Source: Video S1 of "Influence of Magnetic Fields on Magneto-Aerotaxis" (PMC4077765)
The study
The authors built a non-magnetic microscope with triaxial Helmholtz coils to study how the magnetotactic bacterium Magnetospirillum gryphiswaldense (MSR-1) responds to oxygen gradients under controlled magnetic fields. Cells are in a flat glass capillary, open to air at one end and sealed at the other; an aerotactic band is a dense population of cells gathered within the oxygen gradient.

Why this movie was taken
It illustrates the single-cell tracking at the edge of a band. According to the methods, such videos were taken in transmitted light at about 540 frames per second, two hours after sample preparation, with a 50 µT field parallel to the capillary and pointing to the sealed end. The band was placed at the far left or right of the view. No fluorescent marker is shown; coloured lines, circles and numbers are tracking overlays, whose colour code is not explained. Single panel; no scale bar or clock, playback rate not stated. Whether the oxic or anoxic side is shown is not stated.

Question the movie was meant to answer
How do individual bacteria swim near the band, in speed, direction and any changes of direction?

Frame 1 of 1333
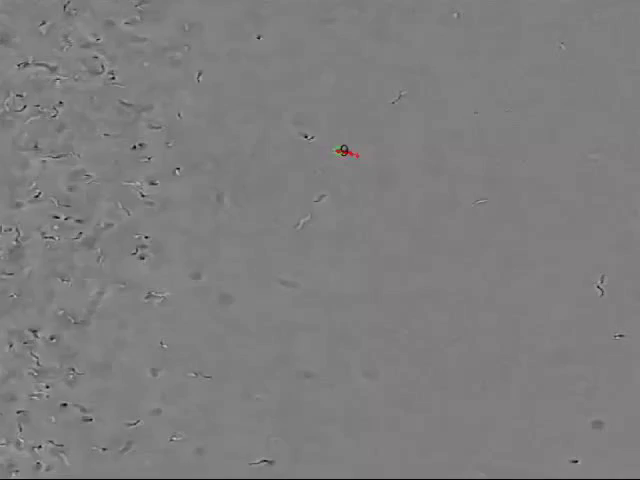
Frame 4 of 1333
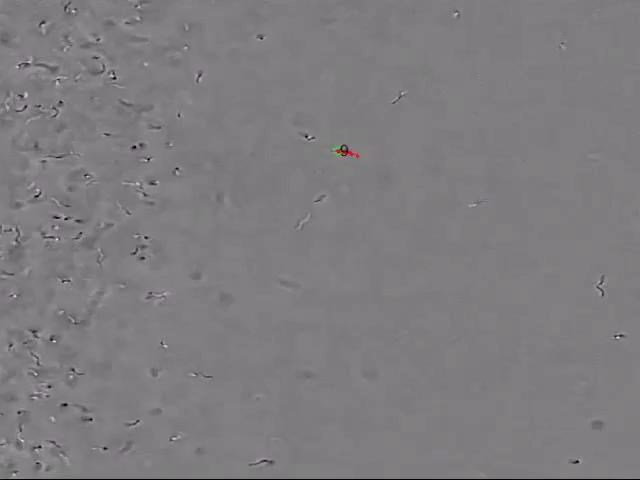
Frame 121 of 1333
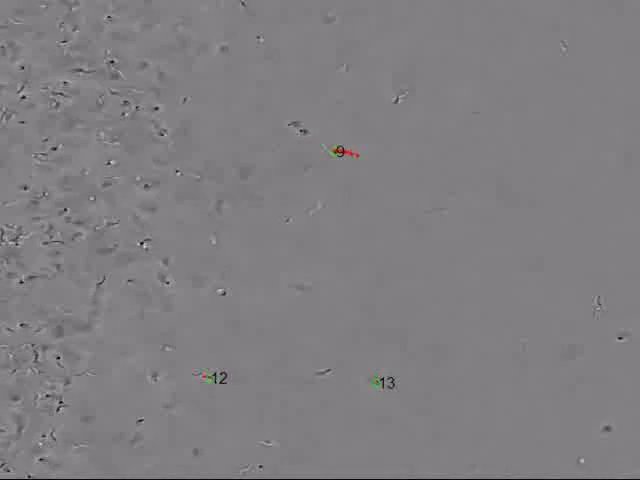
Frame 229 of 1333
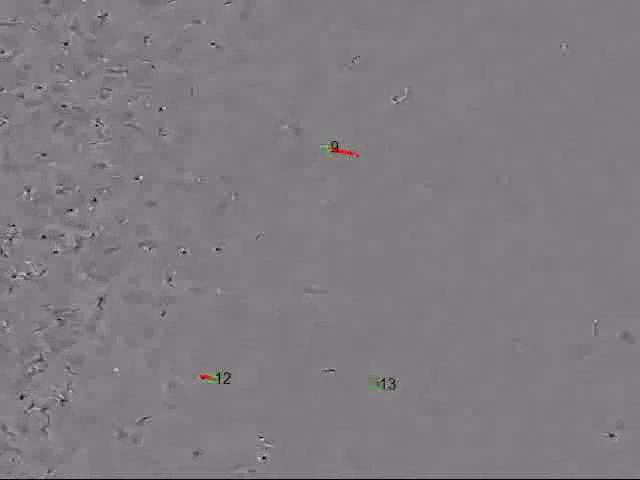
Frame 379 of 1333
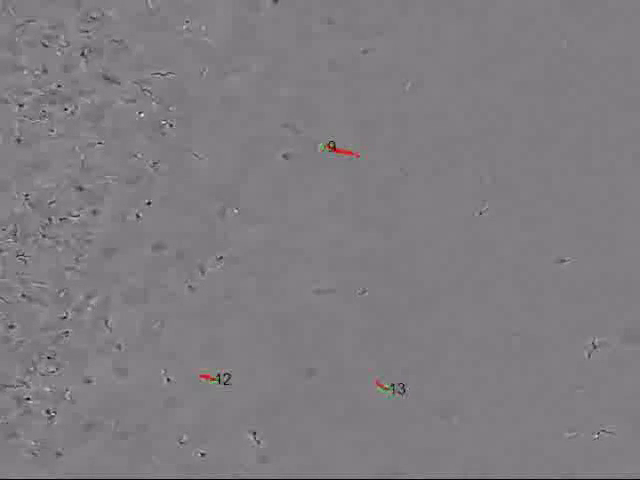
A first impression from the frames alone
Every slanted labelled track deviates clockwise from the presumed field axis, as if each cell veers to its own right. Seen: tracks in both directions tilt the same way, so bandward and outward cells each deviate to the viewer-defined right of their own heading. Cell 13 retraces nearly the same oblique line after reversing. A single tilted field axis would give the same sign, but the slopes vary from shallow to steep. Known: near a wall, rotating flagella and a counter-rotating body produce a chiral turning torque in other bacteria. Inference: a weak 50 µT compass torque could balance such a wall torque. The body would then sit at a steady oblique angle that keeps its sign when a bipolar cell reverses, and the slope would depend on wall distance, magnetic moment and thrust. The notes record the shared tilt but leave its cause uncertain.

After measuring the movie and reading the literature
Shared slant vanishes when unlabelled cells are counted
Nine of ten labelled magnetic bacteria swim along lines slanting the same way, but unlabelled bacteria in the same movie slant the other way about as often, so a shared tendency of all cells to veer to one side is not supported.

The tests that would settle the proposed mechanism (focus at each wall, a stronger or rotated field, dead cells) cannot be run: there is one movie, at one field, with no stated focal depth. What can be tested is whether cells in general veer to their right, and they do not.

The labelled tracks do look that way. Following the printed numbers, nine of ten labelled cells travel along lines sloping down to the right, by about 13 to 62 degrees, whether heading to the band (9, 12, 16, 20) or away (13, 14, 15, 17, 19); cell 18 is almost vertical. Cell 13 reverses, but its return is short, flat and below its outward line, so it does not clearly retrace it.

The unlabelled cells disagree. Of 55 clear unlabelled tracks in the same space, 21 slope like the labelled ones and 31 the other way; matched for speed it is 10 against 14. Merging fragments into likely cells leaves 19 against 27 down to 13 against 12, depending on the cut. So the population is roughly balanced, and I do not claim an opposite bias. Neither heading shows a rightward excess. Several opposite-sloping swimmers are plain to the eye, one passing beside cell 14 on the other diagonal. The same measure, applied around labelled cells, recovers the right sign in the six same-sign cells that pass the cut, though it failed on 13, 17, 18 and 20. Tracks follow body axes on average, with large scatter.

The simplest reading is wide angular scatter at 50 uT and a small labelled set that leans one way. The paper's own numbers fit: lengthwise speed is 0.69 of total speed on the anoxic side, and reversals average 167 degrees. The cause of the scatter is inferred, not shown.

Evidence against me: labelled and unlabelled sign counts differ, with p from 0.0008 for raw tracks to 0.012-0.107 after merging, in a test chosen after seeing the pattern. Brightness has a weak trend with tilt that does not survive correction. A subset near one wall stays possible but untested. The band edge leans about 11 degrees, so horizontal is not a certain field axis.

Wall torque competing with magnetic torque is already published for this species in microtraps. Nothing new remains, and I score this low.

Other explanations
1. Chiral wall torque balanced by magnetic torque in every cell (first reader). For: labelled cells in both headings deviate alike; such a torque is known near walls in other bacteria. Against: unlabelled swimmers of both headings tilt both ways. Needed depth and field tests cannot be run. About 3%.
2. Same torque, but labelled cells near one wall and others at other depths. For: labelled and unlabelled sets differ; a weak trend of tilt with brightness (rho -0.28, p=0.04; dark -0.26, p=0.06; contrast -0.24, p=0.08) goes its way, but does not survive five tests and is a poor depth proxy. Against: both signs occur side by side; no mean offset of track from body. About 4%.
3. A tilted field or camera axis. For: band edge leans about 11 deg, enough for the shallow cells 9 and 12. Against: slopes spread from 13 to 62 deg; unlabelled body axes average -8.6 deg. About 12% as the main cause of the labelled sign.
4. Drift, flow or stage motion. Against: labelled cells move both ways along the slant. About 2%.
5. Selection by the authors' tracker, with thresholds, a minimum length and removal by hand. Plausible non-random subset, but predicts no particular sign. About 9%.

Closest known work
Nearest opened: PMC9365388 (passages): MSR-1 in 10 um high microtraps at 0, 50 and 500 uT, trajectories explained by wall torque competing with magnetic torque, U-turns at 500 uT. Same: species and the torque-competition idea. Differs: side-wall reorientation in circular traps; no constant rightward tilt in the passages read. After the unlabelled count, nothing is left as new here.
PMC12045620 (passages): obstacle channels, wall sliding, best throughput at 50 uT; no handed deviation in the passages read.
PMC6817740 (passages): MSR-1 in a 5 um channel; cites rotating trajectories very near walls; no steady oblique angle in an oxygen gradient.
PMC4438609 (abstract opening only): E. coli circles beside surfaces, handedness set by surface properties.
PMC11402855 (abstract opening only): E. coli at a surface with unexpectedly high drift perpendicular to its escape; not magnetic.

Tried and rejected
Boxed sums of red overlay mixed lines 14 and 18, so label-text matching replaced them. A first script ran out of memory. Tracks near the top and bottom borders were dropped as artefacts. Dark, bright, contrast, x and y against tilt: nothing survives five tests. Re-zeroing to the band normal (+11 deg: 17 same, 30 opposite) or mean body axis (-8.6 deg: 21 same, 29 opposite) did not make unlabelled tilts one-sided in the labelled direction. Merging fragments shrank the opposite excess, so I no longer claim an opposite bias. Tracker control gave invalid or wrong values for 13, 17 and 18.

